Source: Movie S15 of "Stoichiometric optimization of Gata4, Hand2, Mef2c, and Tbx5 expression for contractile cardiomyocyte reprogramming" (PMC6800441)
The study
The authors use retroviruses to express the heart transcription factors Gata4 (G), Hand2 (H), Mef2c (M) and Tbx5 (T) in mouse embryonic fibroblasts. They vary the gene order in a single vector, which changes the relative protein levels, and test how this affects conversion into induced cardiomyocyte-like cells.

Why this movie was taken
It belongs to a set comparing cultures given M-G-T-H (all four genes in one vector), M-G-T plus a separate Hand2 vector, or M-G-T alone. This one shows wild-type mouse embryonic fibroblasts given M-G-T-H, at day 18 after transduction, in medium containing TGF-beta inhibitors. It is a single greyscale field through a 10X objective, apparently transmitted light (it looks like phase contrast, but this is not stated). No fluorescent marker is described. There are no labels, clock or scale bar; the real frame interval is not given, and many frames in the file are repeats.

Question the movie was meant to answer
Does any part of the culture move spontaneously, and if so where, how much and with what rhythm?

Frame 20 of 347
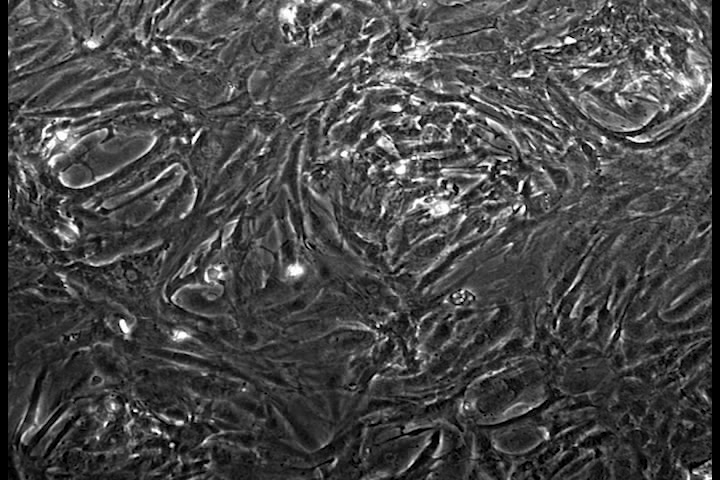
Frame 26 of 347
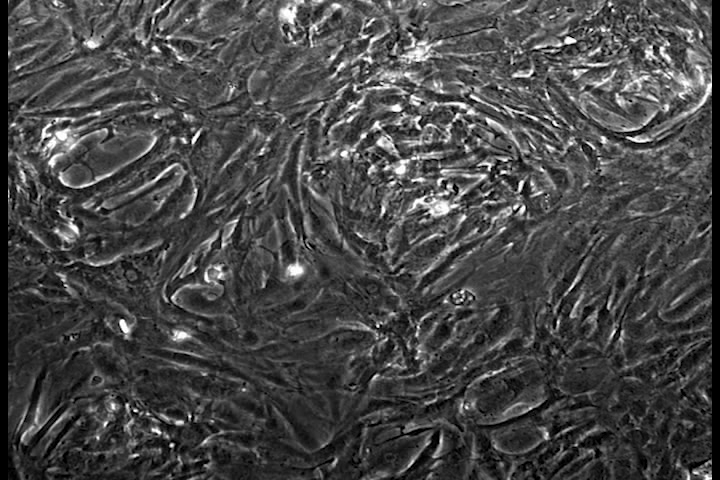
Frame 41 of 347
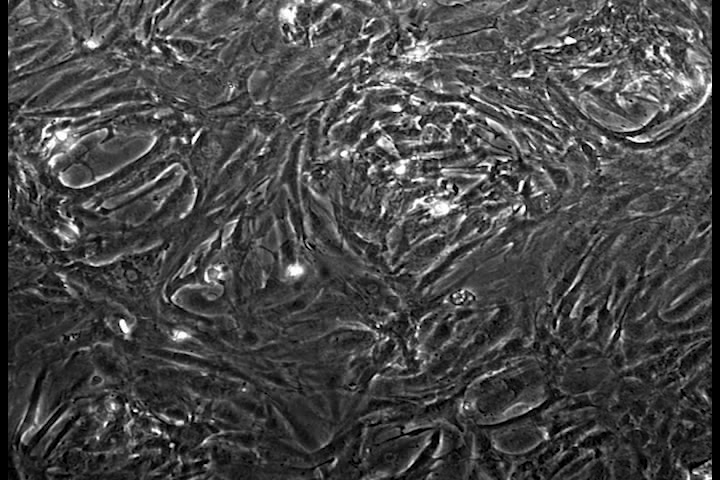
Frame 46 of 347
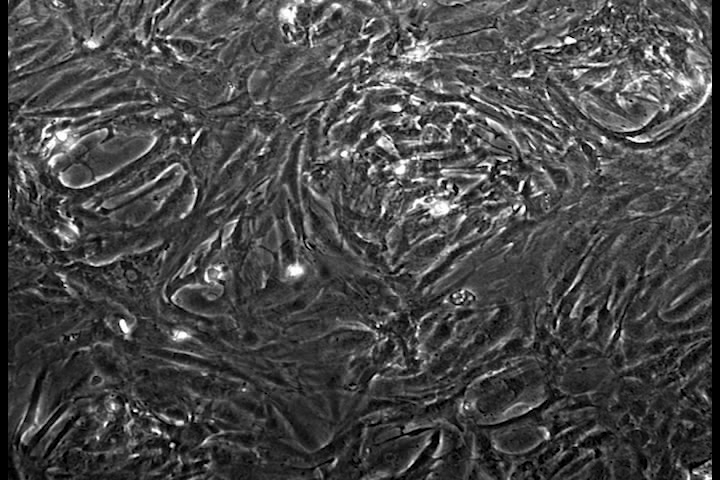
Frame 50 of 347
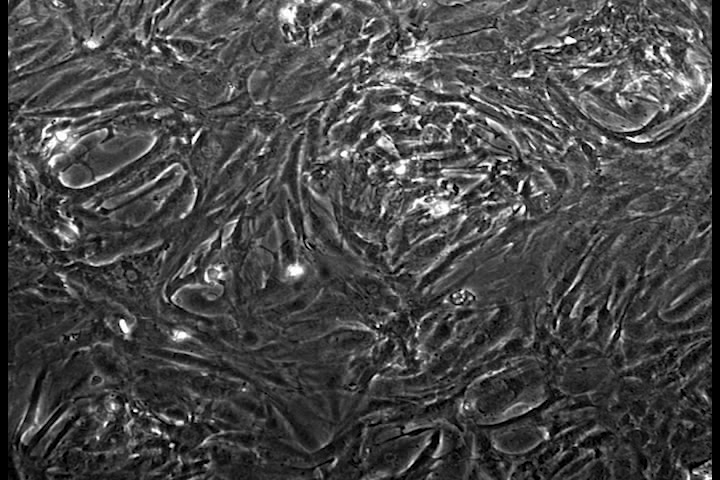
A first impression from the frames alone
Two separate patches seem to change from drifting past each other to a fixed delay. The noted beat times are about 23, 44, 65, 74, 92 and 104 for the mound's lower edge, and about 17, 41, 66, 80, 97-98 and 110 for the rough patch. Paired in order, the rough patch starts about 6 frames ahead, is nearly in step at 65-66, and then follows the edge by about 6 frames at each of the last three beats. Both patches also go from gaps above 20 frames to gaps of about 9-18 at the same point. The notes treated the two as mostly beating apart. Coupled oscillators known from heart-cell cultures can drift until one captures the other, so the early edge beat at 74 may have started a leader-follower relation through weak gap junctions or stretch. The link is my inference. Only six beats per patch are available, and peak times are uncertain by about one distinct image (3 frames).

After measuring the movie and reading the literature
Two beating patches: real rhythms, locking not shown
In a dish of fibroblasts turned into heart-like cells, two neighbouring patches beat at the times noted, but the steady delay between them rests on only three beats and cannot be told from chance.

What could not be shown comes first. The claim needs a delay that stays fixed beyond chance, and only 3 of 6 paired beats carry it, in one pair of patches and one clip. The shuffle test would catch a true three-beat lock only about half the time (52%), so the failure to find it does not exclude it. Cause is untested: there is no voltage, calcium or blocker record.

The beats are real. The file is one clip of 38 distinct images played three times. Optical flow places twitches of the right lower edge at frames 1, 22, 44, 65, 74, 91 and 104, and of the rough patch at 1-5, 16, 41, 65, 80, 97 and 110-112. All 12 noted times are right within one image. The method finds synchrony where it must exist: halves of the same patch correlate at 0.84-0.89 with no lag in 3 of 3 patches.

Delays run -2, -1, 0, +2, +2 and +2 or +3 images. Both patches also move near frame 1, which the reader did not list; if that is a beat, only the edge went cleanly from long to short gaps. The beat at 97 is clear only in the upper half of the rough patch, and the last peaks in the final image. One-image choices for two peaks move the shuffle probability from 0.006 to 0.33; the half-patch peaks correspond to 0.12. Cross-correlation in the late half peaks at the claimed lag, but with p=0.12. Any steady run of three appears in 27-35% of shuffles and in 9 of 55 domain pairs, this one included.

Some results go against independence. Intervals correlate at 0.90 (p=0.03), or 0.60 (p=0.13) with the first beat. And the left part of the lower edge, a separate patch, follows the rough patch by two images over the whole clip (r=0.46, p=0.03, uncorrected; neither half alone is significant). That relation has the opposite order to the claim, so it does not support capture by the edge.

At five isolated edge beats, neither the strip between nor the rough patch moves above rest, so visible stretch is unlikely.

I judge chance agreement between separate rhythms most likely (about 72%), late capture by the edge about 12%. The paper text, supplement and Fig. 3 give only counts of beating loci; Fig. S3 could not be displayed. Intermittent synchrony across fibroblasts is published for cardiomyocytes (PMC3123623). Locking was not tested in the five other movies, which are equally short.

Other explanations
1. Late capture of the rough patch by the right edge (about 12%). For: interval correlation and lag peak above. Against: three beats, unstable p. If playback is real time (inferred, about 10 images/s) the lag is about 0.2 s, against 0.7-2.2 ms over one fibroblast and 11 ms over two (PMC3123623); longer chains could be slower.
2. The rough patch instead leads the left edge patch, throughout rather than from frame 74 (about 10%). For: r=0.46 at lag 2, p=0.03; nearest left-edge beats lag by 1.6, 2, 2 and 1 images at rough images 13, 21, 26, 32. Against: post hoc; the left patch has an unmatched beat at image 9; no two-image lag at rough images 0-5; the next left beat after rough image 36-37 would fall outside the clip; p=0.44-0.50 in each half alone.
3. Stretch transmitted from edge beats (about 2%). Against: no displacement seen between the patches; smaller strain not excluded.
4. Common pacemaker or field-wide rate change (about 3%). Against: the left-edge patch has its longest gap at frames 46-71.
5. Dropped or repeated images (about 1%). The file loops and blends, but dropped images would shorten all patches' gaps together, which is not seen.

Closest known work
Nearest: PMC3123623 (opened, passages): two cardiomyocyte networks joined by fibroblasts synchronise with a delay, and sometimes lose and regain synchrony, with asynchronous periods under 30 beats. Same: two beating groups separated by other cells, intermittent locking. Differs: primary cardiomyocytes, built bridges, electrodes, ms delays. Left as new, if the lock were real: only that it happens between iCM patches.
PMC8178324 (opened, passages): two attached clusters synchronise to a longer interval; here gaps shorten.
PMC10891142 (opened, passages): simulation of fibroblast links between uncoupled myocytes, hypothesised to add delays or premature beats.
PMC4579788 (opened, passages): GHMT iCMs with TGF-beta inhibition beat; passages read give counts, no patch-to-patch timing.
PMC8313529 (abstract only): mechanical communication between spheroids.

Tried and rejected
Loops 2 and 3 as replicates: same images. The lower edge as one oscillator: it holds at least two patches with different beats. Field-wide acceleration. Mechanical tug at edge beats: not seen. Other-movie run in a check printed nothing and was redone; S16 has a field shift, so M-G-T-H movies were rerun with rigid-shift removal. Spread 0.8 and p=0.004-0.005 in a check used fractional peak times I assigned and are not relied on; with ±0.5-image jitter the spread stays within one image in 52% of draws. Not run, because they need new data: long recording, dye imaging, gap-junction blocker.

